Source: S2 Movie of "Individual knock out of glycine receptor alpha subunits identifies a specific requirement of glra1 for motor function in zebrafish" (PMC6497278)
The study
Glycine receptors are chloride channels that mediate inhibitory neurotransmission in the brain stem and spinal cord. The authors used CRISPR/Cas9 to knock out each of the five zebrafish alpha subunit genes one at a time, and examined development and motor behaviour.

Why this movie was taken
It is part of a closer look at motor behaviour in one of these lines. It shows a single homozygous glra1-/- larva, 7 days post-fertilization, in a petri dish, filmed while its response to touch is tested. A companion movie shows a sibling of the same age as control. Slow-motion recording at 120 frames per second with an iPhone 6 on a LabCam (iDu Optics) mount; single view, no fluorescent marker is described, and the image colour is not said to report anything. There is no clock or scale bar; the file contains many repeated frames, so real time per frame is uncertain. The moment of touch is not stated.

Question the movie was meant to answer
How do the body and tail of a glra1-/- larva move, if at all, after touch, and does the larva change position?

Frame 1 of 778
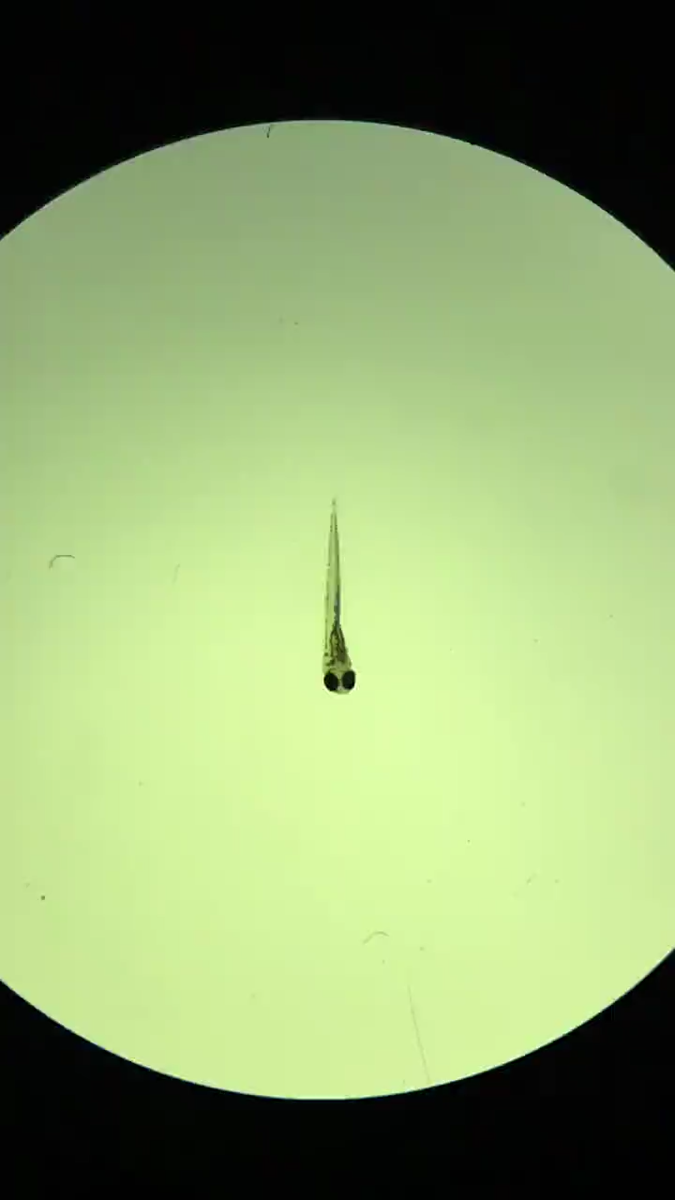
This is the escape circuit of a 7-day zebrafish larva, from skin to muscle. In normal larvae, touch excites trigeminal neurons in the head or somatosensory neurons in the trunk and tail. These drive hindbrain reticulospinal cells, including the Mauthner cells, and spinal motor neurons. One flank contracts in a fast C-bend, then contractions alternate between sides and travel tailward, pushing the fish away. Commissural interneurons keep the sides out of phase by releasing glycine onto the opposite side, where chloride flow through glycine receptors holds motor neurons and premotor cells below threshold.

This larva lacks functional glra1, one of five alpha subunit genes. Touch will test whether the remaining subunits suffice. If they do not, both flanks might contract together, stiffening or shortening the body instead of bending it; other zebrafish mutants with impaired glycinergic transmission behave this way.

For now the larva appears at rest: its trunk and tail are straight, with no bend or kink that would show one-sided contraction. The eyes are pigmented and body form looks grossly normal, so any motor fault need not reflect gross malformation. One frame cannot separate relaxed muscle from balanced bilateral tension, and no touch is visible yet.

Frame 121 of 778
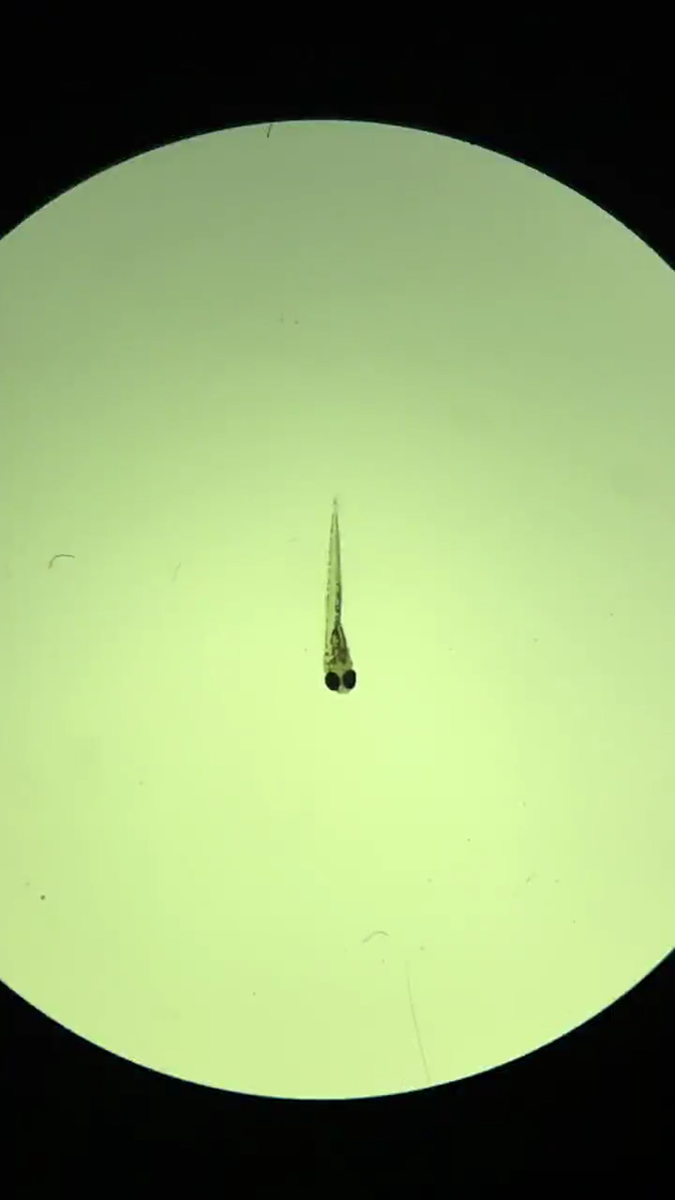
The motor circuit stays quiet: the larva holds the same straight posture, length and position, with no tail beat, bend or shortening, and no probe has come into view. So this is still the baseline before any visible touch, and says nothing yet about the response.

The stillness does carry a modest message. Losing glra1 does not, over this short stretch, leave the spinal network firing in visible spontaneous spasms. Probably little excitatory drive is reaching the motor neurons, so missing glycinergic inhibition would have little to restrain; the defect, if there is one, should show when touch recruits both sides. Remaining glycine receptor subunits or GABA receptors could also be keeping the network quiet. Normal larvae at this age swim in bouts separated by pauses, so a pause alone does not mark this fish as mutant. The unchanged length argues against a fresh bilateral contraction, though steady low tension cannot be excluded.

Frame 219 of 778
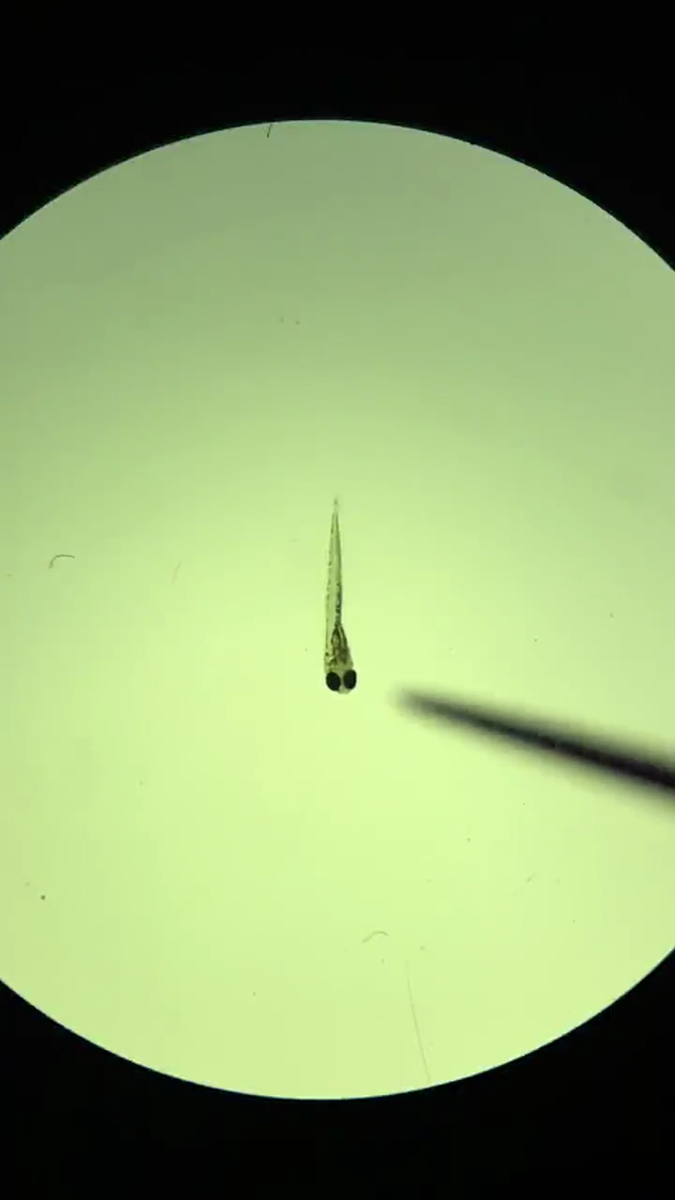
The escape circuit has still not fired, although the larva is now receiving possible warning cues. A probe comes in from the side and closes to within about a head's length of one eye, while the trunk and tail stay straight and the body keeps its length and position. No contact is visible, and the blurred tip probably still lies above the larva's plane, so this is not yet a failed touch response.

In normal larvae of this age, an expanding dark shape can drive escape through the retina and tectum, and water movement can do so through the lateral line and ear. Glycinergic inhibition also helps set the Mauthner cell's firing threshold, so losing glra1 could make the fish jumpy. The stillness gives no sign of that here, but the approach may be too weak a stimulus, or remaining glycine receptor subunits and GABA may be holding the threshold. If touch follows here, trigeminal endings in the head skin would probably carry it.

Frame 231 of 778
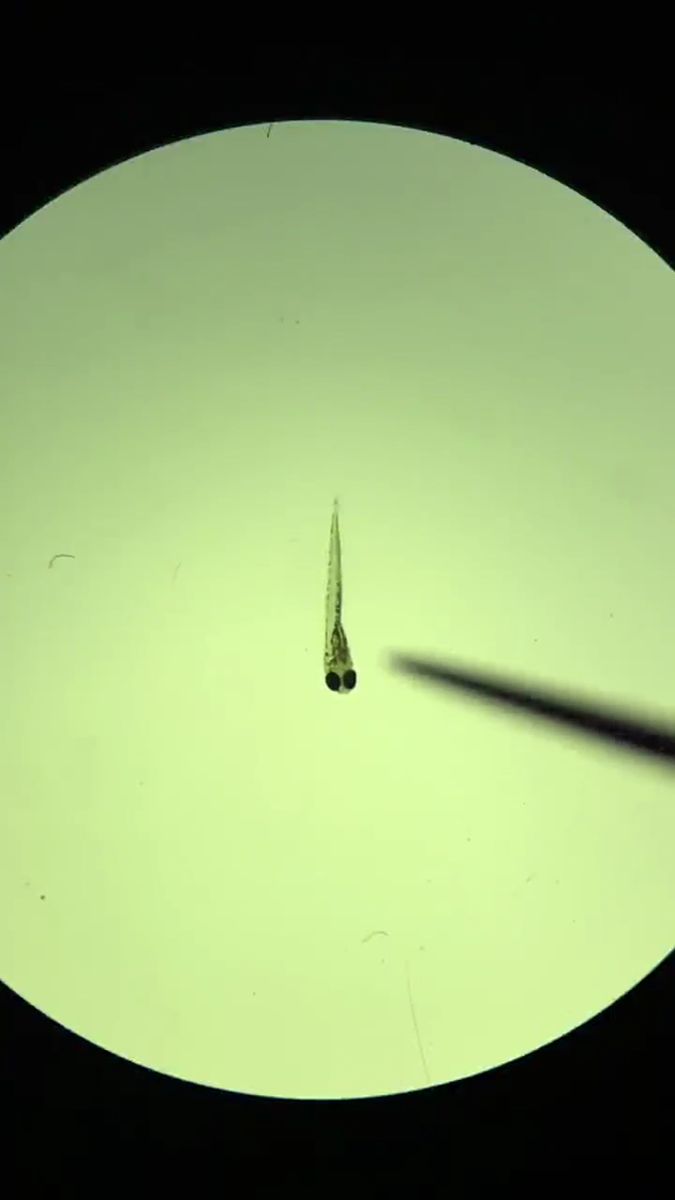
The escape circuit remains below threshold as the probe slides tailward beside the larva, from just ahead of the snout to just behind the eye, and edges slightly closer. The larva does not bend, shorten or drift, so neither flank has visibly contracted, and a clear gap with no visible contact means the touch receptors have still not been tested.

The aim now seems to be the back of the head or front of the trunk, which slightly weakens my earlier guess of a purely trigeminal route: in normal larvae, touch behind the head can also enter through Rohon-Beard or dorsal root ganglion neurons in the spinal cord. Either way, the signal would reach hindbrain escape neurons and then both sides of the cord, where the loss of glra1 should matter most. The continued calm suggests that any visual or water-flow cue from this slow approach is too weak to trigger escape here.

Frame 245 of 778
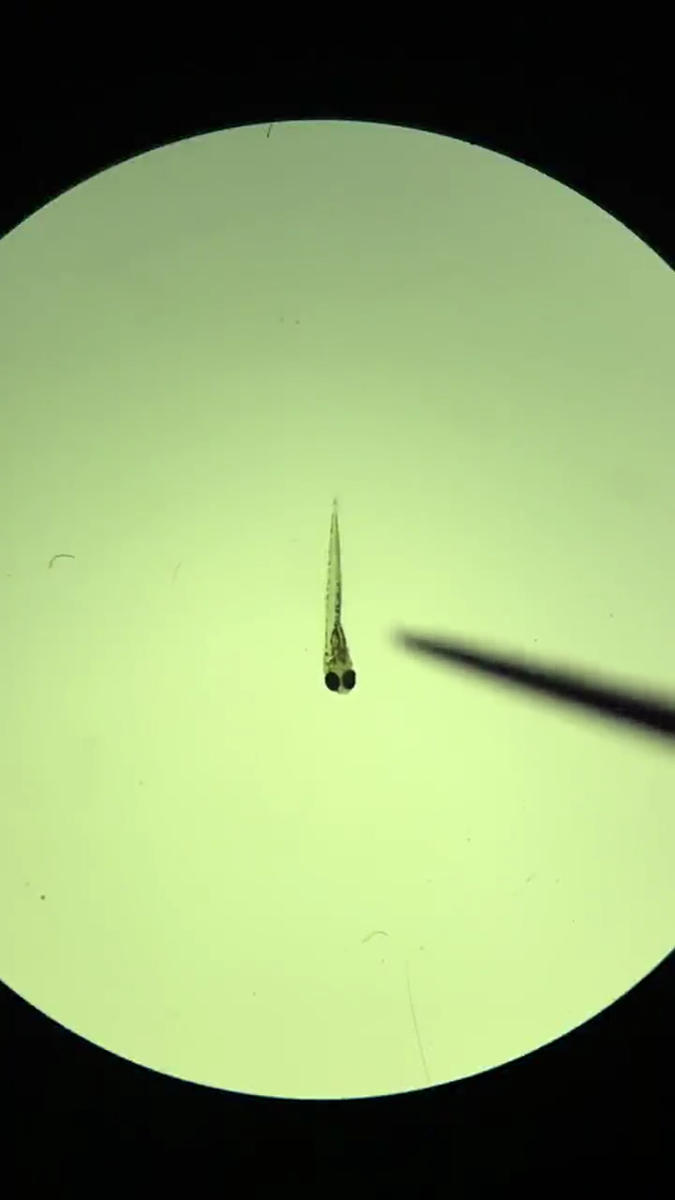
The larva's motor circuit stays silent: its trunk and tail remain straight, with unchanged length and position, while the probe shifts further tailward without closing the gap. With no visible contact, this is still baseline, not a failed touch response.

The tip now lies level with the front of the trunk, so if it moves straight in, spinal touch neurons look more likely than trigeminal endings to carry the signal. In normal larvae, these neurons excite local spinal interneurons and ascending pathways to the hindbrain, so touch here would draw on glycinergic inhibition in both cord and brainstem.

The probe's sideways sweep also evokes no visible startle. That fits an escape threshold that is not grossly lowered, but a slow object that is not approaching is a weak looming cue, and any water flow reaching the lateral line is probably small. The calm therefore says little about how well inhibition works once the circuit is strongly driven.

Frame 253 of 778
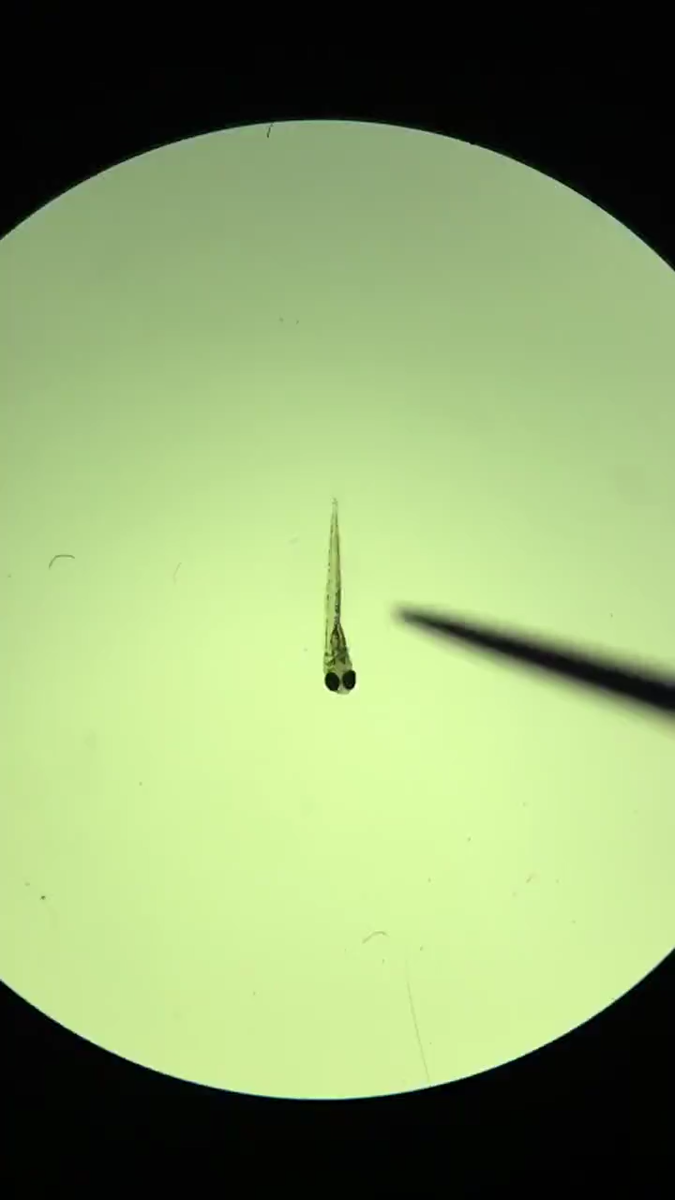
The larva's escape circuit stays silent: trunk and tail remain straight, at the same length and in the same place, and the probe still has not visibly touched the skin. This is still baseline.

The probe tip has slid further tailward, to roughly mid-body near the rear of the abdomen. It also looks somewhat sharper, so it is probably being lowered toward the larva's plane. Contact here would strengthen the case for spinal touch neurons (Rohon-Beard or dorsal root ganglion cells) over trigeminal endings. In normal larvae, a strong stimulus to the head recruits the Mauthner cell together with its hindbrain homologs, whereas the same stimulus to the tail recruits the Mauthner cell alone (PMC8503961), so the further back the contact, the more the fast escape should lean on that one cell pair. Either route still needs glycine to keep left and right flanks out of phase, so the test of glra1 would remain valid.

A descending probe should push some water past the lateral line, but any such flow has not triggered a visible startle.

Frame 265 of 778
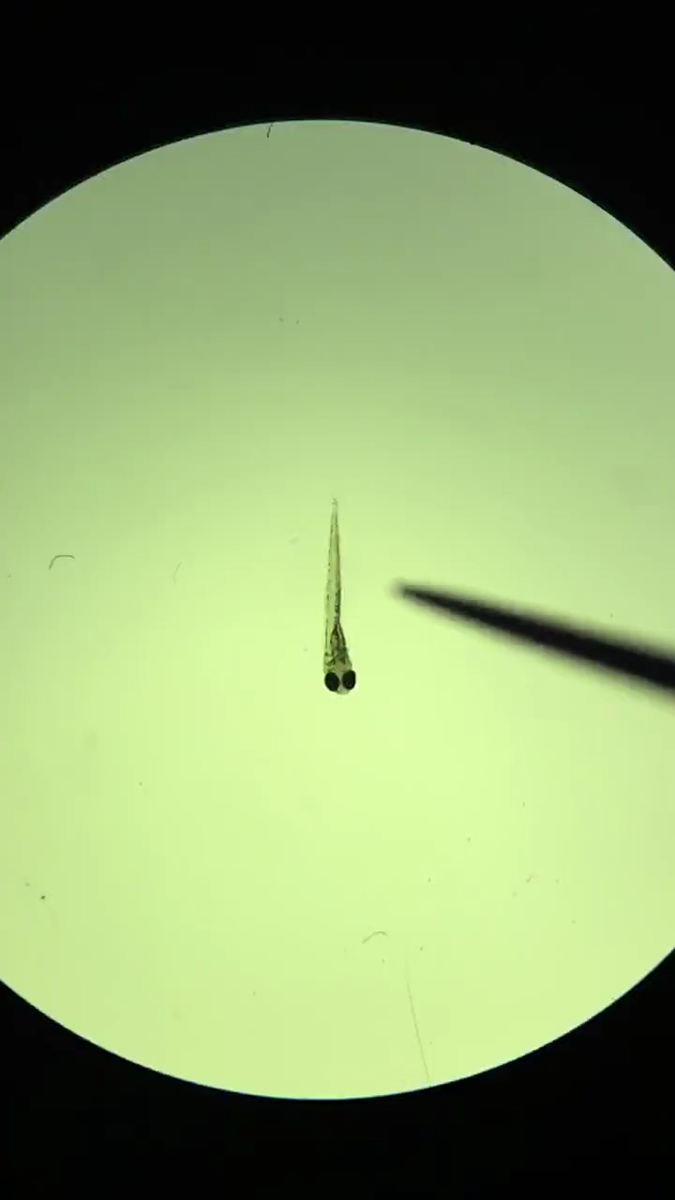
The larva's motor circuit remains quiet: trunk and tail stay straight, with the same length and place, so neither flank has visibly shortened. The probe tip slides a little further tailward, to just past mid-body, but keeps its gap of about one and a half head-widths from the flank, so the skin is still untouched and this remains baseline.

The tip stays blurred and does not sharpen further, which weakens my suggestion that it was being lowered toward the larva's plane; it may only be sweeping sideways above it. Any water flow reaching the trunk's lateral line is then probably slight, and the lack of startle tells us little about excitability without glra1. If contact comes at this level, Rohon-Beard or dorsal root ganglion endings would most likely carry it into the cord, leaving the left-right balance of the response still to be tested.

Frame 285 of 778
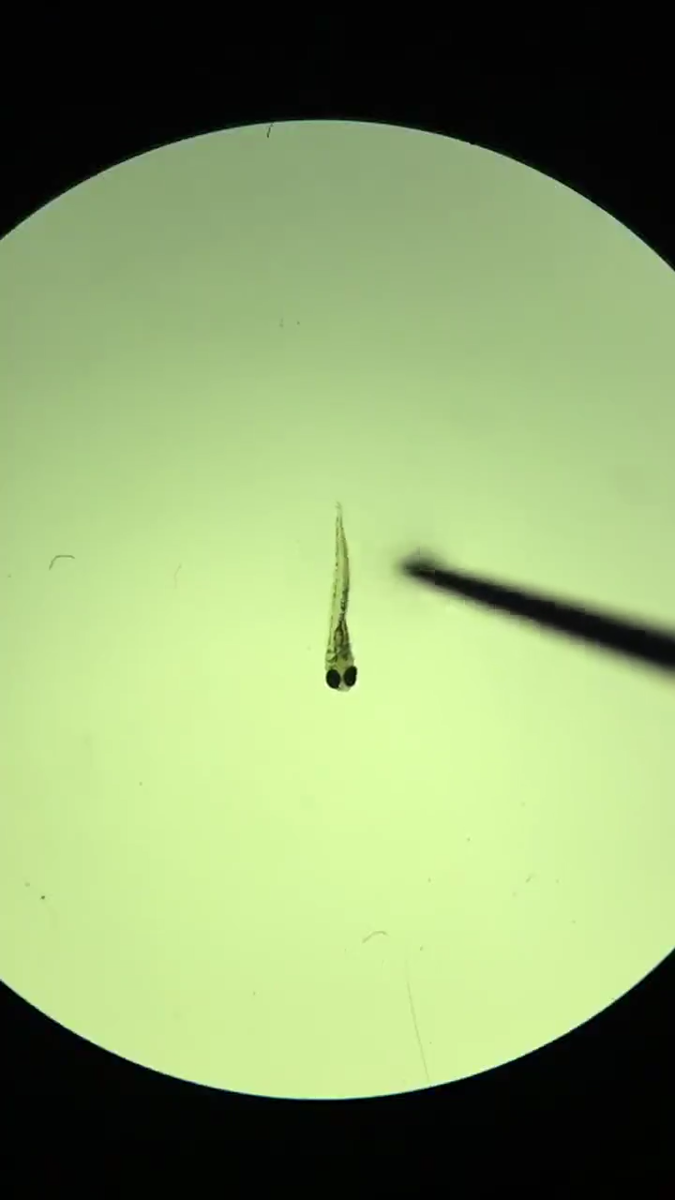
The larva's motor circuit probably stays quiet even though the straight trunk now appears to develop a shallow bow, convex toward the probe, and the tips of head and tail draw about 3% closer together. If this were muscle, the far flank would be contracting more strongly in mid-trunk, a direction that fits turning away from a stimulus, but it would be far weaker than the C-bend expected in normal larvae and the head hardly turns.

A dark halo forms at the probe tip just as the bow begins, probably as the probe meets the water surface, which revives my idea that it was being lowered. Two debris specks beside the body, which have no muscle, jump by about a tenth of a head-width at the same moment and in nearly the same direction as the larva. A dimpled surface bending the image, or water pushed by the probe, therefore explains the bow better than contraction, although a weak contraction underneath cannot be excluded. The skin is still visibly untouched, so any response here would have had to come from water movement at the lateral line or skin.

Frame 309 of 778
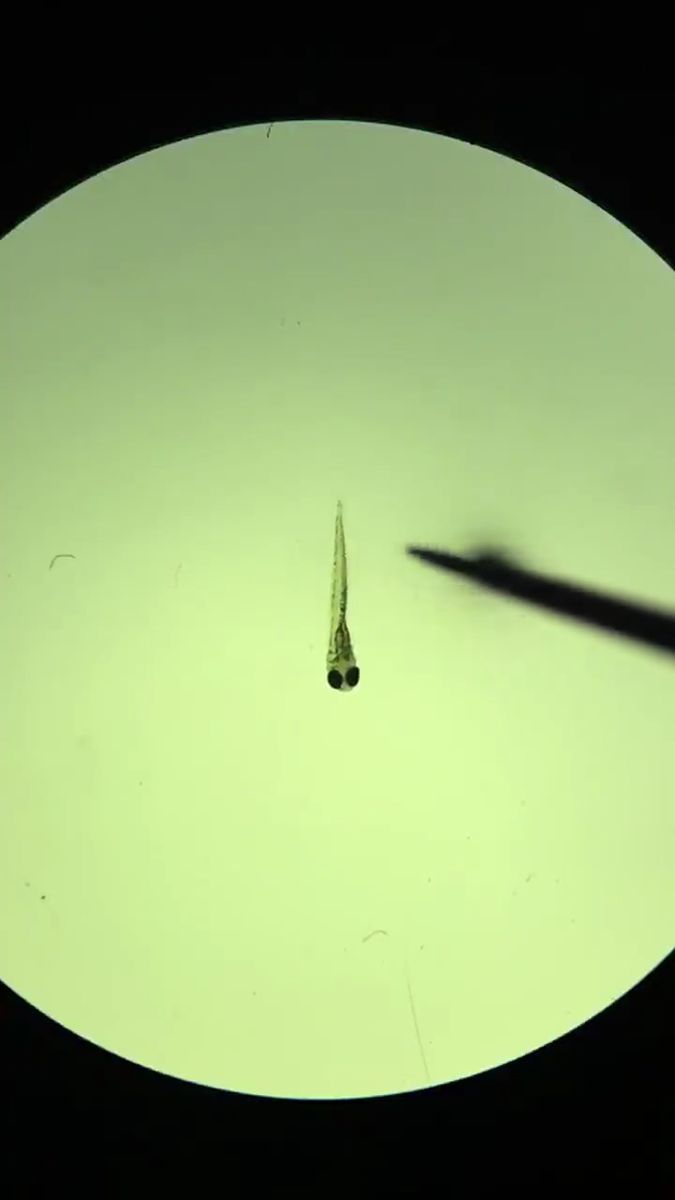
The larva's motor circuit still shows no output of its own: the shallow bow fades smoothly back to a straight trunk and the head-to-tail length begins to recover, with no counter-bend, tail beat or forward movement. In normal larvae, an escape bend is followed by a bend to the other side and by swimming.

The bow fades as the tip pierces the water and sharpens, while the dark halo where the shaft crosses the surface slides up the shaft, away from the fish. This again favours refraction by a dimpled surface over muscle, though a weak one-sided contraction that relaxed remains possible.

The tip is now underwater beside the tail but still about two head-widths from the skin. Its entry should have pushed some water past the lateral line without evoking a clear startle, so missing glra1 does not make this fish grossly hyperexcitable to that cue. Touch itself remains untested.

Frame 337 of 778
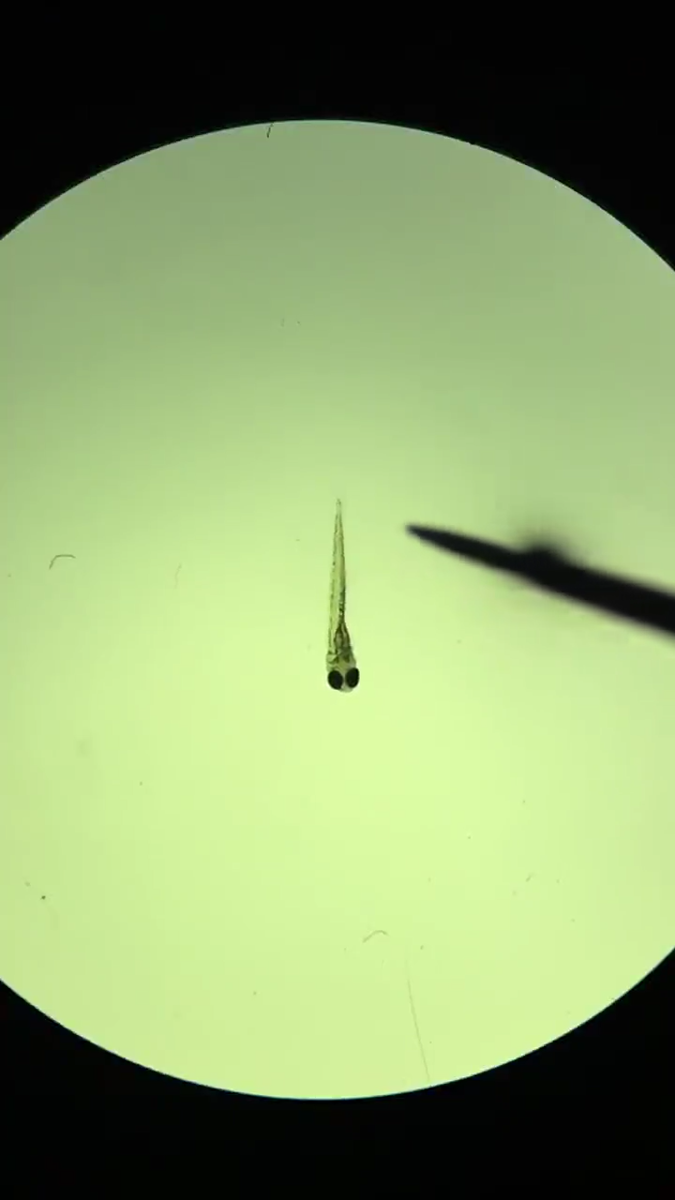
The larva's motor circuit stays silent as the probe sinks deeper and its tip slides toward the end of the tail: trunk and tail remain straight, and the fish has not drifted or swum. The gap to the skin is still about two head-widths, so touch remains untested.

The last trace of the bow is gone, with no second bend, while the surface halo has moved further up the shaft, away from the fish. That fits the refraction explanation again and makes an abortive escape less likely.

Hair cells in the tail's lateral line probably receive some water flow from the moving shaft, but this slow movement evokes no visible startle, so any excitability caused by losing glra1 stays hidden at this drive. If contact comes here, Rohon-Beard or dorsal root ganglion endings in the tail would carry it. In normal larvae, tail stimulation can evoke a fast bend to the opposite side (PMC8503961), and tail touch evokes swimming by side-to-side trunk contractions (PMC7438329), so failed left-right alternation would show in both the first bend and the tail beats.

